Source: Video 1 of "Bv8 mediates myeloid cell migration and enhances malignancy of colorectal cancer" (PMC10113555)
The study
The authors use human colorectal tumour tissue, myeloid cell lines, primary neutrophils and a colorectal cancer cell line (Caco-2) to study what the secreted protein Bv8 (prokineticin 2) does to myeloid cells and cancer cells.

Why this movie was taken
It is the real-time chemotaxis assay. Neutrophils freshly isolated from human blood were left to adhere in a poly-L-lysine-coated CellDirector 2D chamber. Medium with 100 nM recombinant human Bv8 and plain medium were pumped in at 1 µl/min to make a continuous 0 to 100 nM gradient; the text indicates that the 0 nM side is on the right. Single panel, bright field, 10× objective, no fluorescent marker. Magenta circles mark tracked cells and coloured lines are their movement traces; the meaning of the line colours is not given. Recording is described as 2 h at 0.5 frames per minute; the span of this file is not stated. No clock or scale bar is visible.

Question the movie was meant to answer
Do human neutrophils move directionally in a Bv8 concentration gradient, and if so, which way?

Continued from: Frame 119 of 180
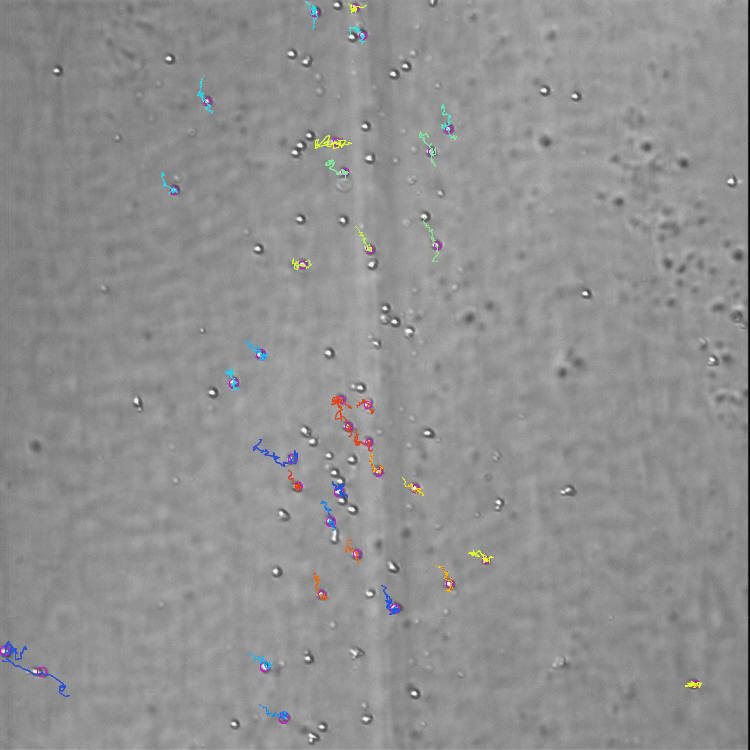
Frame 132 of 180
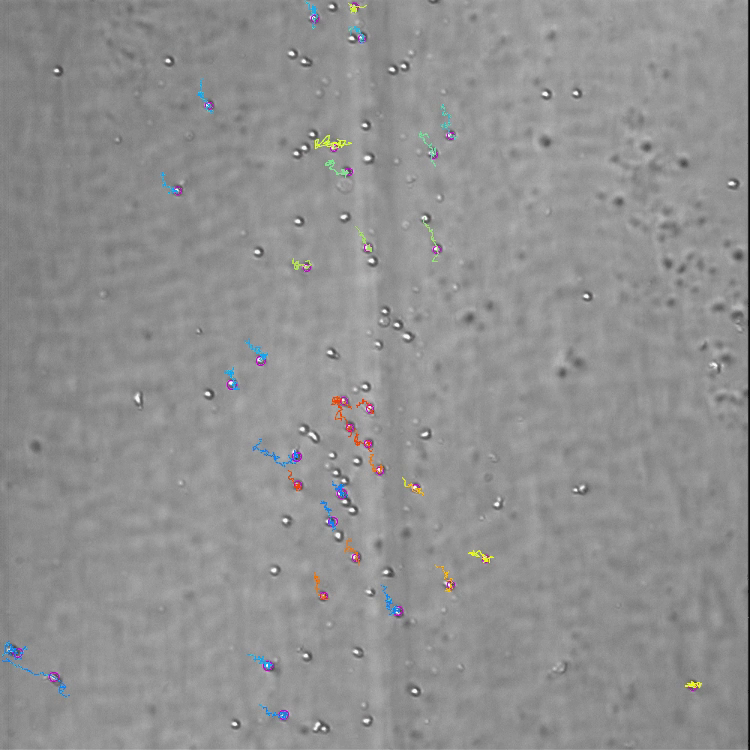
The clearest neutrophil runs now point away from Bv8. The circled cell at the far Bv8 edge travels over another diameter toward the Bv8-free side, ending more compact, and its circled neighbour, which had edged the other way, moves about a diameter in the same direction. On the Bv8-free side, an untracked elongated cell also advances steadily by over a diameter, keeping its projections. This is the former rod that ran toward Bv8, so it is retracing ground it had already covered.

Most others change shape almost in place. The short rod below the central cluster quickly rounds up, as if contraction outlasted its protrusion, while a cell left of the cluster lengthens toward its neighbour. The lumpy crawler at the bottom reaches a round neighbour and comes to lie against it. The outlying cell on the Bv8 side swings its axis but barely travels, and a cell lower on the midline moves toward Bv8 as it shortens.

Three runs in one direction are compatible with repulsion, but a cell that has run both ways in the same gradient fits a random walk at least as well. Small shifts toward the Bv8-free side recur mainly among tracked cells, while untracked compact cells remain mixed, so selection is also still a viable explanation.

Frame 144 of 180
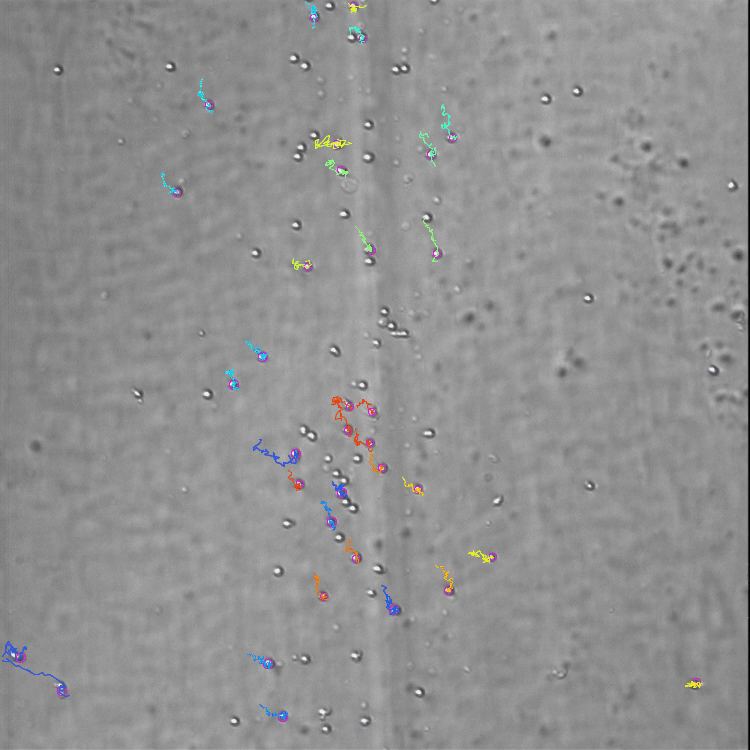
The neutrophils still polarise and round up independently, and only the circled cell at the far Bv8 edge sustains its run, moving more than another diameter toward the Bv8-free side and down the chamber. The untracked crawler on the other side also advances about a diameter away from Bv8, but retracts its projections into a compact body, probably as RhoA–myosin contraction overtakes protrusion. It is now back near where its earlier run toward Bv8 began.

Others oppose them: a midline cell stretches and travels about a diameter toward Bv8, and a tracked upper cell edges the same way. The outlying cell on the Bv8 side becomes briefly two-lobed, then thin and oblique, without travelling, while the end of the midline chain lengthens along the gradient.

At the bottom, the crawler that had come to lie against a round neighbour climbs past it and lets go, ending over a diameter farther up the chamber while the neighbour barely moves. Contact neither held it nor stopped it, so the two were probably only touching. Repulsion remains possible for the persistent crawler at the edge, but not a population-wide response.

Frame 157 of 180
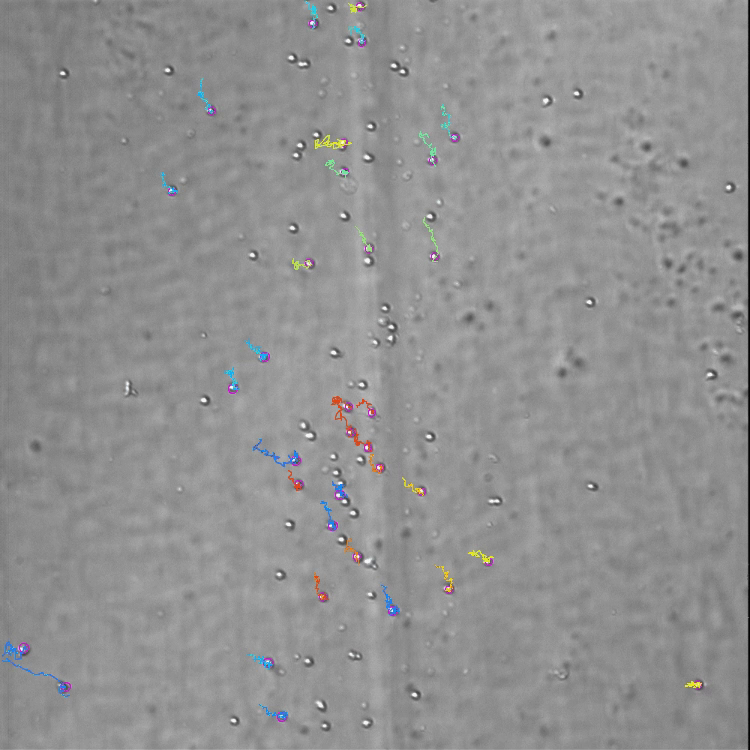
The most persistent neutrophil run has now stopped. The circled cell at the far Bv8 edge barely moves, while its circled neighbour shifts nearly a diameter up the chamber, so the best candidate for repulsion did not hold its heading.

The cells that most clearly rework their fronts now end nearer Bv8. A lower midline cell draws out into a long teardrop, then shortens toward the Bv8 side, ending lumpy beside a circled neighbour. The cell ending the midline chain goes from rod to ragged to compact and shifts nearly a diameter toward Bv8 as it tucks under its neighbour, probably as RhoA–myosin contraction pulls in its far end. The outlying cell moves about a diameter that way but ends forked, as if protrusions compete.

The former crawler on the Bv8-free side re-extends along the gradient with little net travel, while a tracked upper cell edges away from Bv8. Conflicting headings and the stalled run favour intermittent random motility over sustained repulsion here.

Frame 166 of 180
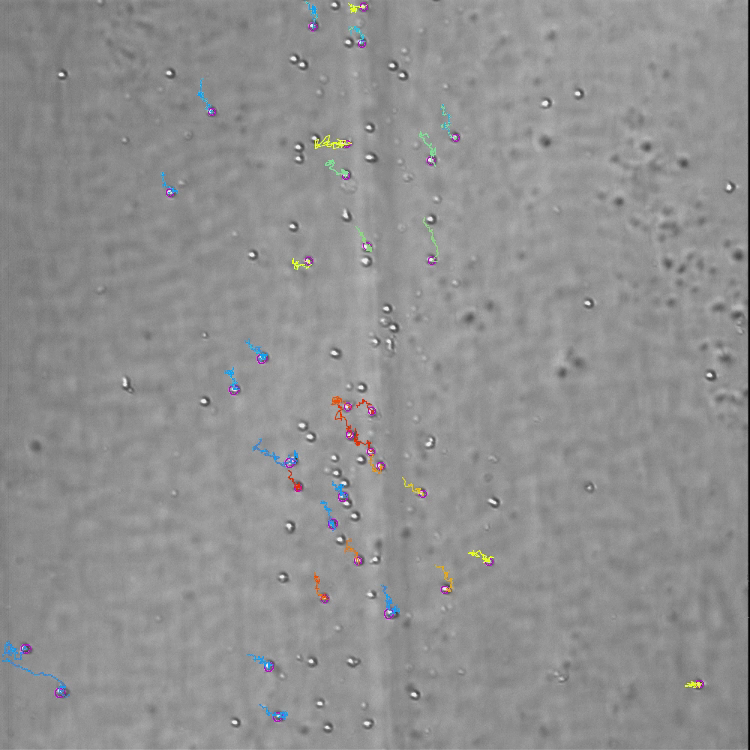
The neutrophils mostly remodel in place, and few travel as far as a cell diameter. The outlying cell on the Bv8 side resolves its fork into one short rod, probably because one protrusion outcompeted the other, yet it barely advances. The lower midline cell briefly stretches along the gradient, then becomes compact and separates from its circled neighbour by shifting slightly away from Bv8, giving back part of its earlier approach. The former crawler on the Bv8-free side also shortens. Meanwhile, a round cell above it becomes ragged and lobed, and the end of the midline chain draws out thinly across the gradient, so polarity is still being switched on and off cell by cell.

The circled cell at the far Bv8 edge, the best candidate for repulsion, now edges about half a diameter back toward Bv8 and down the chamber. Several other tracked cells also slip slightly toward Bv8, while others go the opposite way. Late in this recording, neither attraction nor repulsion is holding a common heading, which fits weakly persistent random motility.

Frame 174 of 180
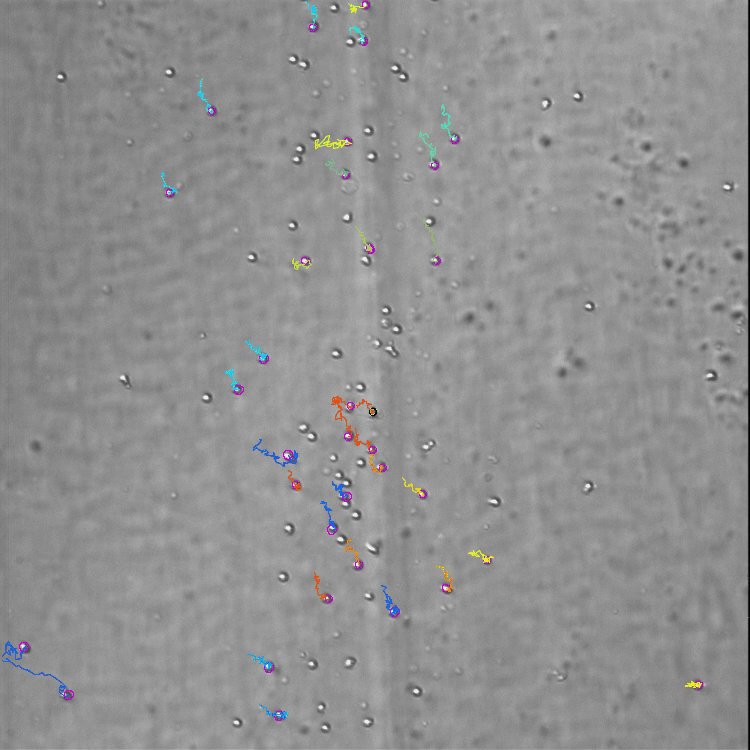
The neutrophils are still restarting fronts singly, and little of this becomes travel. The lower midline cell goes furthest: from compact it lengthens across the gradient, then becomes an oblique rod lying over a diameter farther up the chamber. It moves against the earlier downward drift, so it is probably actively crawling, with protrusion along an axis unrelated to Bv8. The outlying cell on the Bv8 side re-forms a head and short tail yet hardly moves, and the end of the midline chain goes from curved to forked while slipping slightly down the chamber.

The circled cell at the far Bv8 edge reverses its recent retreat, shifting under a diameter toward the Bv8-free side. Several other tracked cells also edge that way by about half a diameter or less, but some move the opposite way and untracked cells are mixed. A weak repulsive bias remains possible, but this late the tracked cells' small shifts still cannot separate it from random motility or how cells were chosen.

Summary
Neutrophils move by holding a protrusive front, generally built by Rac-driven actin, against a RhoA–myosin contractile rear. Bv8 could steer this through PKR1 and PKR2, which can couple to Gq, Gi and Gs [PMC9776816]. The 180 frames hold only 42 different images, each repeated about four times. At the stated 0.5 images per minute these would span about 82 minutes, but no clock confirms that.

At frame 1 most cells are compact. Through frames 10–39 some stretch, round up and re-extend on their own schedules. In frames 39–64 a rod-shaped cell on the Bv8-free side runs toward Bv8, contracts by 77, then retraces its path to near its start by 144. Around 94–106 several cells rebuild fronts after protrusions compete, often off the gradient axis. Two cells enter at the far Bv8 edge by about frames 52 and 69; the later one runs toward the Bv8-free side through 144, then stalls. From 157 to 174 cells mostly reshape with little travel. Throughout, compact cells creep slowly down the chamber. The in-focus specks among them creep as far, while out-of-focus background spots stay fixed, so this is probably passive transport by flow.

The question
Partly answered, and directed repulsion is not established. All 31 cells circled at frame 1 end nearer the Bv8-free side, by about 1.2 diameters on average. However, 34 untracked compact cells that could be followed shift only about 0.3 diameter that way, with 19 going that way and 8 the other. Twenty small specks, which presumably do not crawl, shift about 0.6. Pooled, the compact cells move about 0.7 diameter, no farther than the specks within error. The bias away from Bv8 is thus strong in the circled set but not demonstrable in the population, so how cells were chosen matters. All three groups move farther down the chamber, by about 1.2–1.8 diameters. The two longest runs oppose each other: an untracked cell goes over five diameters toward Bv8, and the circled edge cell over six away from it. Travel is also slow. If the stated rate holds and a cell is about 10 µm, the circled cells' net shift is near 0.15 µm/min, whereas human neutrophils in an fMLP gradient crawled at about 7 µm/min [PMC8399494]. Without a Bv8-free control or reversed gradient, neither repulsion nor population-wide attraction is shown.

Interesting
1. Single cells travel both ways in the same gradient. The rod runs over four diameters toward Bv8 and returns, and a circled upper cell also goes toward Bv8 and back. The paths are clear; random persistence is likely, but fading sensitivity to Bv8 is possible. In other work Bv8 attracted a human monocyte line [PMC3553000], so a neutrophil response could differ by cell type. Track every cell, stain afterwards for neutrophil and eosinophil markers, and add PKR blockers.

2. Specks and compact cells share the downward shift that crawlers can oppose. Shear along the channel is a known effect in flow-based gradient chambers [PMC7158383]. Confidence is fairly high that the shift is mostly passive; flow-guided crawling is a lesser possibility. Subtract the motion of beads or fixed neutrophils, and reverse or stop the flow.

3. Many neutrophils stretch or fork without travelling, so polarity seems poorly coupled to traction. Poly-L-lysine may give charge-based rather than integrin-regulated adhesion, or Bv8 may be a weak polarising signal. The behaviour is clear; the mechanism is a guess. Compare fibrinogen or ICAM-1 coatings, uniform Bv8 and an fMLP gradient, imaging actin at higher magnification.

